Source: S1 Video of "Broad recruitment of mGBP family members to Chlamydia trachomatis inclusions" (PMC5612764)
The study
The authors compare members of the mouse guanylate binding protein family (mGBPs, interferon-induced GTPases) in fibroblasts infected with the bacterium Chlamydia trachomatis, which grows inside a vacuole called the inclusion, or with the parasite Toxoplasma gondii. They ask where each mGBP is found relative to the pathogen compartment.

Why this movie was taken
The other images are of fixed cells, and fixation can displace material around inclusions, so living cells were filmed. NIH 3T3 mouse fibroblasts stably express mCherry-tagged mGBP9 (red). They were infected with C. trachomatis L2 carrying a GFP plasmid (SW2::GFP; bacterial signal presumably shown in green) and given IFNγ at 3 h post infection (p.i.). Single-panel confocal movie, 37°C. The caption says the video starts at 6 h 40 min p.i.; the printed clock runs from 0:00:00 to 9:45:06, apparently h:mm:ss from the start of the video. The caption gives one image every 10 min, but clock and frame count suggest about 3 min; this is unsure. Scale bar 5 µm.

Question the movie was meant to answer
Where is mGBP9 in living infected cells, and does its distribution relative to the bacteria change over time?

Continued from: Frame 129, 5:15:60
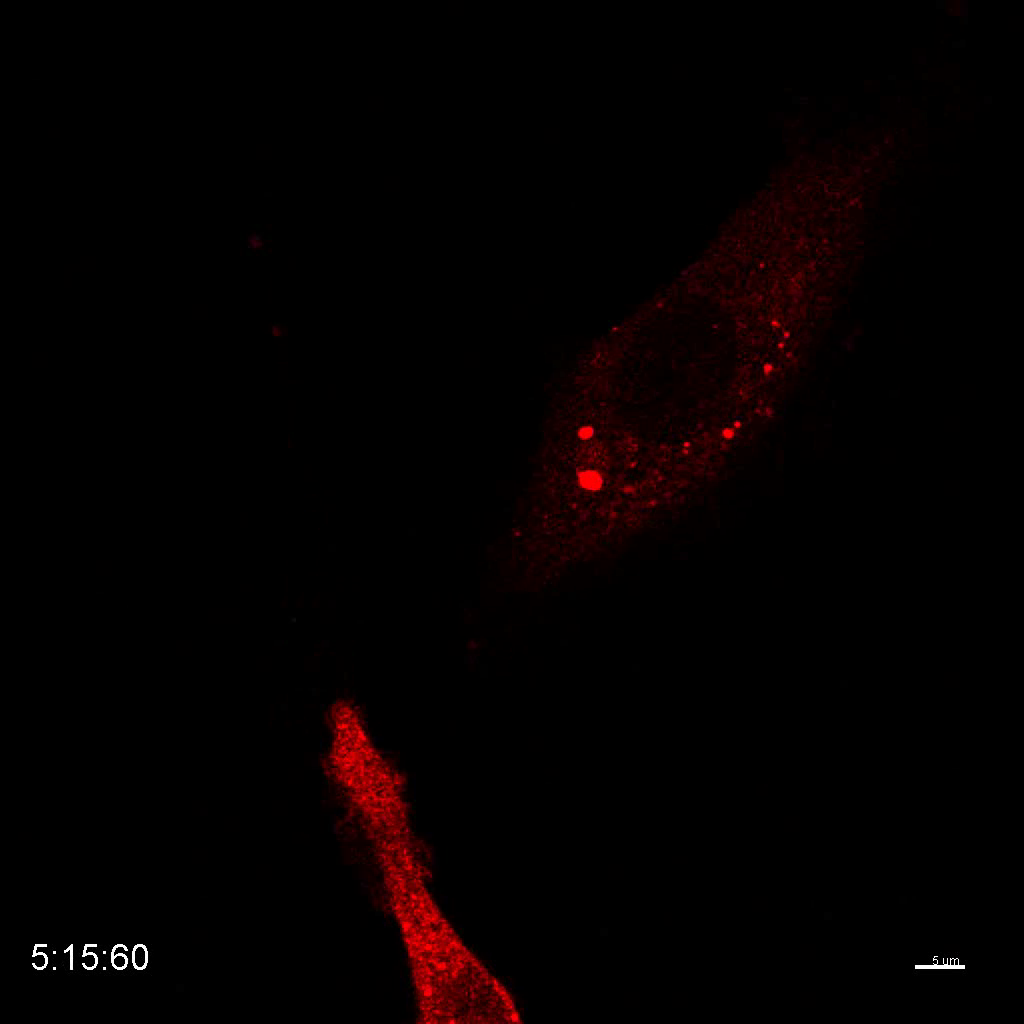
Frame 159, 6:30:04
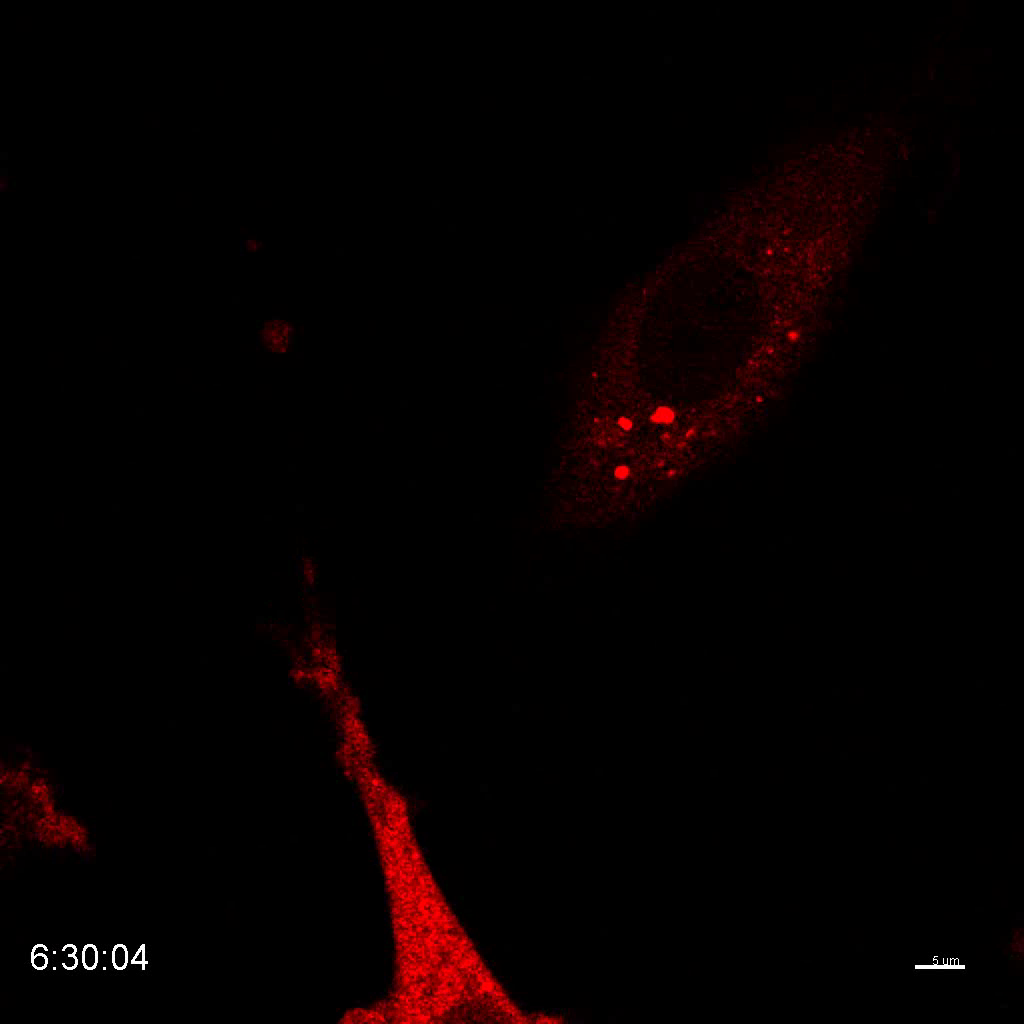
The neighbour's mGBP9 bodies divide and then settle instead of rebuilding a ring. The larger body becomes lobed by 5:21 and has separated by 5:31. One part, about 2 µm wide, comes to lie against the nucleus, while two others of about 1.5 µm stay 4-7 µm away. The three keep this triangular layout to 6:30; the outermost briefly looks double near 6:17. The dim granular patch persists, about 1.7-2.4 times as bright as nearby cytoplasm, but the bodies now lie beside it rather than around it. This supports separable assemblies or coated vesicles that have come off a lasting mGBP9-containing compartment. The small puncta along the far nuclear flank become fewer.

The brighter fibroblast stops leaving: its nucleus stays at the field edge while the withdrawn end regrows by 5:40. That process then thins, refills and thins again, probably through alternating actin protrusion and retraction. An mGBP9-positive lobe, from a third cell or this one, enters nearby. One remnant on the abandoned path swells from about 1 to 2.6 µm and its mGBP9 signal rises about tenfold, so it gains content or comes into focus rather than only rounding. Swelling on a retraction fibre, as in migrasomes of other migrating cells (PMC11473597), is possible.

By about 13 h 10 min p.i., too few or too dim bacteria are a less likely explanation for the missing GFP; these cells may be uninfected, or GFP may not be displayed.

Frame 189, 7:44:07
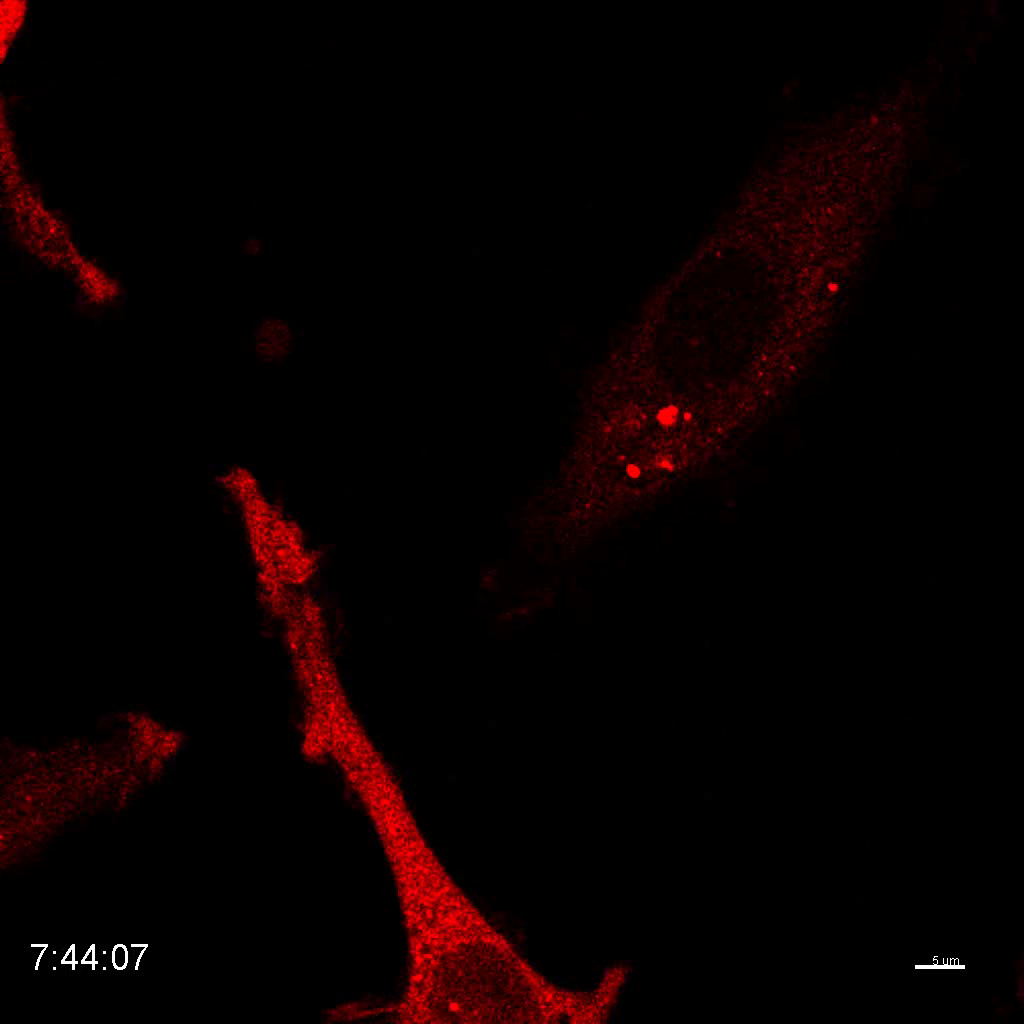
The neighbour's mGBP9 bodies are still exchanging partners, so the triangular layout I described as settled was temporary. Two of the three draw together and appear as one elongated body beside the nucleus by 7:02. This stays mostly compact, about 2 µm wide and lobed, with a small punctum alongside. The third persists about 6 µm away, while several smaller puncta appear nearby by 7:12-7:22 and then become fewer. The dim granular patch next to them remains about twice as bright as nearby cytoplasm to 7:22, then grows less distinct by 7:42. Contact or fusion of mobile assemblies or coated vesicles near this compartment fits better than an inclusion coat, and no rim returns. The cell also extends a thin, faint end away from the nucleus by 7:44.

The brighter fibroblast's process thins to a strand at 6:42, refills by 6:52, thins again to a beaded strand at 7:22, then refills and reaches several µm further by 7:42. Its nucleus has moved back by roughly 5 µm, so it is probably reversing again.

The dimmer lobe advances about 9 µm and broadens beyond the field edge, favouring a third cell; another process enters further away. At about 14 h 25 min p.i., no bacterial GFP is visible.

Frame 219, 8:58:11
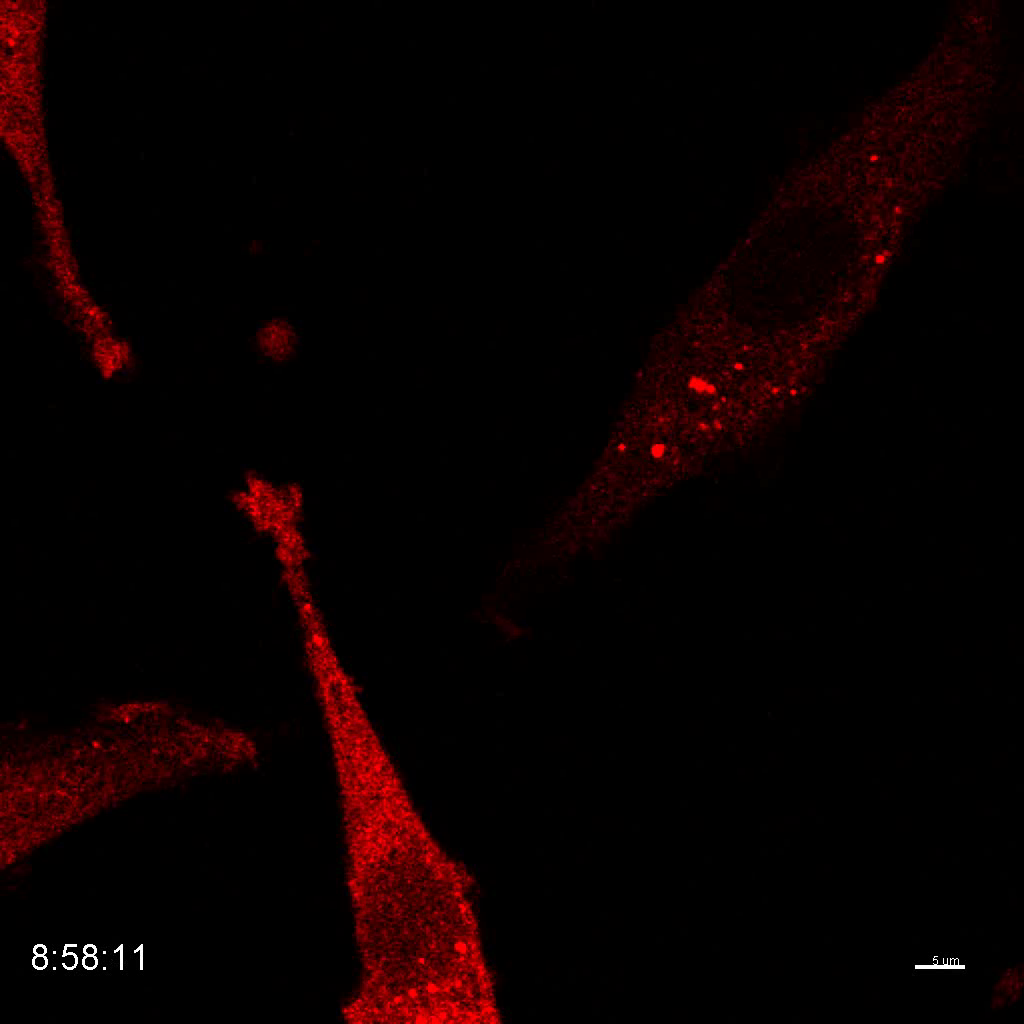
The neighbour now migrates, and its largest mGBP9 bodies lag behind its nucleus. The nucleus moves about 9 µm toward the faint front beyond it, against a nearly stationary remnant, so this is not drift. The main body follows by only 4-5 µm, and its companion by about 3 µm. This weakens my reading of a tightly juxtanuclear compartment; loosely held cytoplasmic assemblies or vesicles now fit better. The main body changes from compact to an elongated, lobed form without separating, while small puncta are numerous around it; shedding or new assembly could supply them. The dim granular patch is no longer distinct after about 8:01, and no rim forms.

The brighter fibroblast confirms its reversal. Its nucleus returns by about 10 µm, mostly after 8:21, bringing trailing puncta into view, while its process ruffles, then narrows behind a tip held nearly in place. The round remnant on its old path keeps its width of just over 3 µm but its mGBP9 signal roughly doubles, through added content or a better focus.

The third cell gains about 7 µm. A fine strand bridges it and that process from about 8:21 to 8:41 and appears to touch it, so the two cells were probably in contact for at least 20 min; by 8:51 only a faint stub remains. At about 15 h 40 min p.i., bacterial GFP is still absent.

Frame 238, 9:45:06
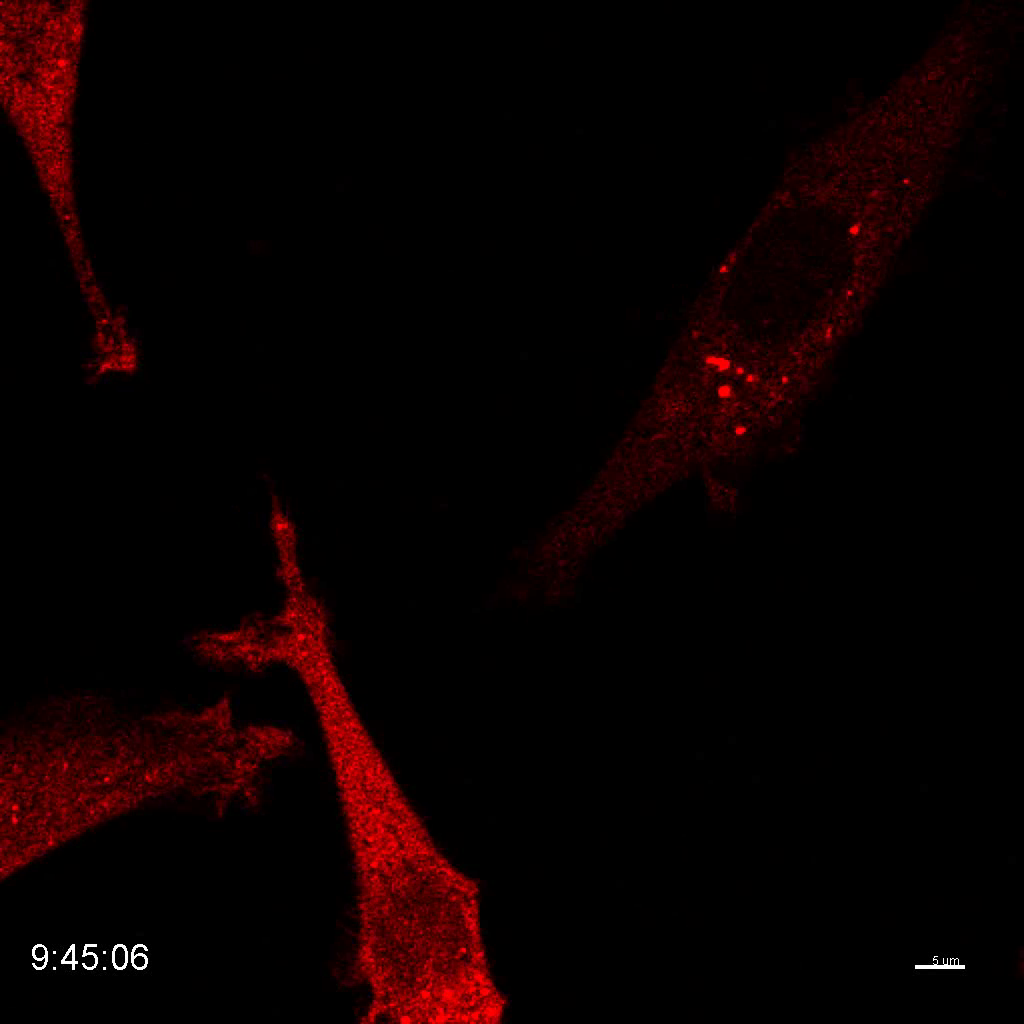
The neighbour gathers its mGBP9 bodies back beside the nucleus, so the lag I described was temporary. Two bodies about 8 µm apart come within about 3 µm of each other by 9:10, mostly in one imaging interval, and stay close as small puncta line both nuclear flanks. Motor transport toward the cell centre is probable, supporting mobile assemblies or coated vesicles, but these may not be the same bodies. No rim forms.

The round remnant on the brighter fibroblast's old path leaves its place. At 9:00 a body of matching width, about 3 µm, lies 14-15 µm closer to that cell, roughly 6 µm beyond the tip of its thinned process. By 9:10 the process has re-extended over this spot and the body is gone from view. The cell may have pulled its own remnant in and taken it up; a freshly pinched-off tip, with the remnant floating away, cannot be excluded. The process end then swells into a round bulb nearly 9 µm wide at 9:30 and shrinks by 9:40 as a side branch of about 10 µm grows, probably through redirected actin growth. The third cell spreads a spiky front without clearly touching it. In the far process, a round mGBP9-free vacuole of about 2 µm moves inward by 9:30, then disappears; a macropinosome is plausible.

At about 16 h 25 min p.i., sizeable L2 inclusions would usually be expected, although IFNγ may restrict them. Without visible GFP or inclusions, the movie shows dynamic mGBP9 puncta but not their relation to bacteria.

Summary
MGBP9 is an interferon-induced GTPase; related GBPs assemble on membranes in other work. In these fibroblasts it keeps two pools throughout: a diffuse, probably cytosolic one, weaker over the nucleus, and mobile puncta. The brighter fibroblast repeatedly switches polarity, withdrawing its tail by 0:22, protruding at both ends from 1:11, gathering toward one side at 1:31 and 2:20-2:30, and freeing its rear in steps after 4:21. Actin protrusion, adhesion release and contraction probably drive this. Its puncta mostly travel with the perinuclear cytoplasm, so much of their redistribution follows movement and shape. The dimmer neighbour shows a separate change: within one 10 min interval mGBP9 concentrates in a 4-5 µm rosette by 2:40, and the bright bodies' share of the cell's signal rises from about 8 to over 20% as diffuse mGBP9 falls. The rosette compacts by 3:10, opens into a beaded ring by 3:52, and breaks into blobs by 5:15 around a granular core about twice as bright as the nearby cytoplasm. The core stays visible to about 7:22, while the blobs separate, meet, lag behind the nucleus and regroup beside it by 9:45. This favours mGBP9 patches on, and later shed from, a lasting mGBP9-containing compartment, though focus changes contribute uncertainty.

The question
The movie answers this partly for mGBP9 and not at all for its relation to bacteria. All frames show diffuse mGBP9 with puncta, often near the nucleus, and the puncta rearrange over hours in living cells (for example 0:00, 1:31, 2:30, 5:15, 9:45). No bacterial GFP or recognisable large inclusion is visible through about 16 h 25 min p.i.; nothing in the frames is distinct from the mCherry signal. The cells may be uninfected, or the bacteria may be dim, out of focus or not displayed. The neighbour's ring near 3:52 is the closest candidate for targeting, but its identity is unknown, its core contains or is covered by mGBP9, and the ring does not last. Neither recruitment to inclusions nor exclusion from them can be concluded.

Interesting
1. *A transient mGBP9 ring forms in the dimmer cell around an mGBP9-positive core (2:40-5:15).* It could be a damaged endolysosome, an autophagic structure or a vesicle cluster; human GBP1 gathers on ruptured endolysosomes (PMC10253393). I am fairly sure of the rearrangement and the core, unsure of their identity. Fast z-stacks with galectin, LC3, lysosome and bacterial markers, plus GTPase-dead mGBP9, would test this.

2. *The lower-expressing cell makes the largest solitary bodies, which approach, merge in appearance and separate.* Expression level alone therefore seems insufficient, although this is a two-cell comparison. Vesicle contact or condensate fusion are possible. Photobleaching, correlative electron microscopy and endogenous tagging, with and without IFNγ, could distinguish them.

3. *A remnant left by the brighter cell's tail swells from about 1 to over 3 µm (5:11-7:41), brightens, then seems to move about 14 µm to the same cell's process and disappear (9:00-9:10).* A migrasome-like vesicle on a retraction fibre that the cell takes back is possible; I am sure of the growth, less sure of the uptake. Tetraspanin-4 and membrane labels at one image per minute would test it.

